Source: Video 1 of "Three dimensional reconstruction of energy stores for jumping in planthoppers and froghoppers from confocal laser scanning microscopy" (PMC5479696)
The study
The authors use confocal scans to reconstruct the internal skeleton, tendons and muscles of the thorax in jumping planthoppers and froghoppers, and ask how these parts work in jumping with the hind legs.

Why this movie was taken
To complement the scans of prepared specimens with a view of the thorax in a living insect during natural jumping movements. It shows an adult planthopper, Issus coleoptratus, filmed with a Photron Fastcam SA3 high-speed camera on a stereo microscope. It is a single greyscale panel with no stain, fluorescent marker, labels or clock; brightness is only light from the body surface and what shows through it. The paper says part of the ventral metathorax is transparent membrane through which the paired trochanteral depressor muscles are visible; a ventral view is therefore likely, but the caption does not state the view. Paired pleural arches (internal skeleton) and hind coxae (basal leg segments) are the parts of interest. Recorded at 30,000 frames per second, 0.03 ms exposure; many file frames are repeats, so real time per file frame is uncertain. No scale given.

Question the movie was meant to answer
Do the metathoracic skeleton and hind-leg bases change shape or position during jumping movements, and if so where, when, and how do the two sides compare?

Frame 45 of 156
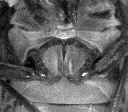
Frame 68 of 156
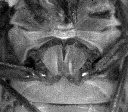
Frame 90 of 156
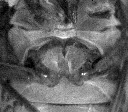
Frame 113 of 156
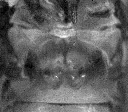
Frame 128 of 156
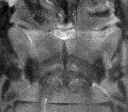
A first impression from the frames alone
The leg base bulges while the attached femur is still sharp. Seen: by frame 86 the rounded rear projection has already bulged over the abdomen, yet both femora keep sharp outlines and near-original angles. The femora blur only from about frame 90. Inference: a rigid trochanter-femur lever rotating in the image plane should move more at its far end than at its base. Base-first change therefore suggests one of four things: rotation about an axis close to the femur's long axis, translation of the trochanter with the coxa, take-up of slack or flexion at the trochanter-femur junction, or bending of a femur that lags by inertia. Any of these would mean early recoil goes into the leg base before the limb accelerates as a unit.

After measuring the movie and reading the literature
One leg's base moves before its thigh
In one filmed planthopper jump, the base of one hind leg moved one to two images before the outer visible part of its thigh shifted sideways, while the other hind leg did the opposite and swung like a stiff rod.

The test that would decide the cause, a side or three-dimensional view of the same jump, does not exist here, and the claim holds in only 1 of 2 legs in 1 jump.

When a planthopper jumps, stored strain is released at the coxa-trochanter joint. If trochanter and femur were one rigid lever seen face-on, the far end should move most. The first reader saw the reverse: the leg base bulging while the femur stayed sharp and in place.

The file holds 21 distinct images, so the finding rests on four, images 10-13. Difference images show the first change at the base of the image-left leg, then at both bases, then in the femora. In image 12 the rear border of the left trochanter has moved 0.8-1.75 pixels, the femur near the base 0.2-0.67, and the distal femur nothing sideways; it follows in image 13. Noise is 0.02-0.07 pixel, static structures stay still, and the same tracker recovers a simulated one-degree femur turn. The amplitude at the lobe depends on the tracking window; the order does not.

The right leg does not behave this way. Its femur starts in image 11 and by image 12 moves more toward its far end, as a rod turning about 1.3 degrees, while the trochanter border is still, although its glint has shifted.

What explains the left leg is inferred. Carriage by the coxa is unlikely, because the coxal rim has hardly moved. Give at the trochanter-femur joint is narrowly my preferred reading: the joint is distinct in the confocal figures, and its movement is described in lantern bugs. The rival is geometry. The hinge runs obliquely, so a rigid leg could first move toward or away from the camera. A small early shift of the left tibia, when the distal femur shows no sideways movement, favours this rival. Nothing here measures energy, so the suggestion that early recoil goes into the leg base is unsupported.

The source paper says the coxae move as a unit and the distal parts in unison; I found no order within a leg in the text read or in Figures 1, 2, 3, 5, 6 and 7. Trochantera moving first, with play at the trochantero-femoral joint, is in print for lantern bugs. What remains new is the fine profile in one Issus leg and its opposite in the other: a single case of a known kind. Marked points filmed from below and from the side would settle it.

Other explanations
1. Rigid trochanter-femur turning about an oblique hinge, the left femur moving first in depth (about 40%). For: the hinge line has a long component in the ventral view (Fig 7C and its supplement, unspecified other planthopper); the glint moves along the femur; the proximal femur interior shifts 0.29 px along its length; the left tibia moves in image 12. Against: the axis must lie almost exactly in the image plane on the left but not on the right; body roll or unequal posture could do this.
2. Flexible or restrained femur lagging, by inertia or held by the coxal protrusion seen in Fig 3Ai (about 8%). Against: the right femur does not lag; holding is untested.
3. Trochanter carried by the coxa (under 4%): left coxal rim 0.27 px in image 12 and still in image 11.
4. Shadow, glint, blur or compression alone (under 5%): controls are still and repeated copies agree. A shadow could inflate the left lower edge.
5. Simple rigid lever in the image plane: rejected on the left, adequate for the right femur.

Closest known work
PMC8714067 (opened by passages), lantern bugs: both hind legs move together 'with their trochantera moving first'; trochanter depression was 'usually accompanied by' femur movement, but movement of the trochantero-femoral joint could make the two femora appear at different angles. Same: planthopper group, trochanter first, play at this joint, apparent left-right difference. Left as new: a displacement profile along the femur in one Issus leg, a one-to-two-image lag, and the opposite order in the other leg; their resolution was 0.2 ms.
PMC12024582 (opened by passages): the start of the jump is best seen from below as coxa-trochanter depression; from the side the femur is the first thing seen to move. No within-leg lag in the passages read.
PMC5479696: the source (opened). It cites Burrows 2009 and 2010 for 30 microsecond leg synchrony; those papers did not appear in my searches and were not read, so an earlier report cannot be excluded.

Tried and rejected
Pooled rigid fits to the whole left femur gave about 1 degree in image 12 with doubled residuals, so local edges were used. Glint and lobe patch tracking after image 13 was dropped for large residuals. Coxal translation was rejected. Codec updates within repeated copies were rejected. Window size changes the lobe amplitude but not the order. Videos 2 and 3 gave neither a repeat nor a hinge axis for Issus. 'Both femora' unmoved at frame 86 was rejected for the right leg.

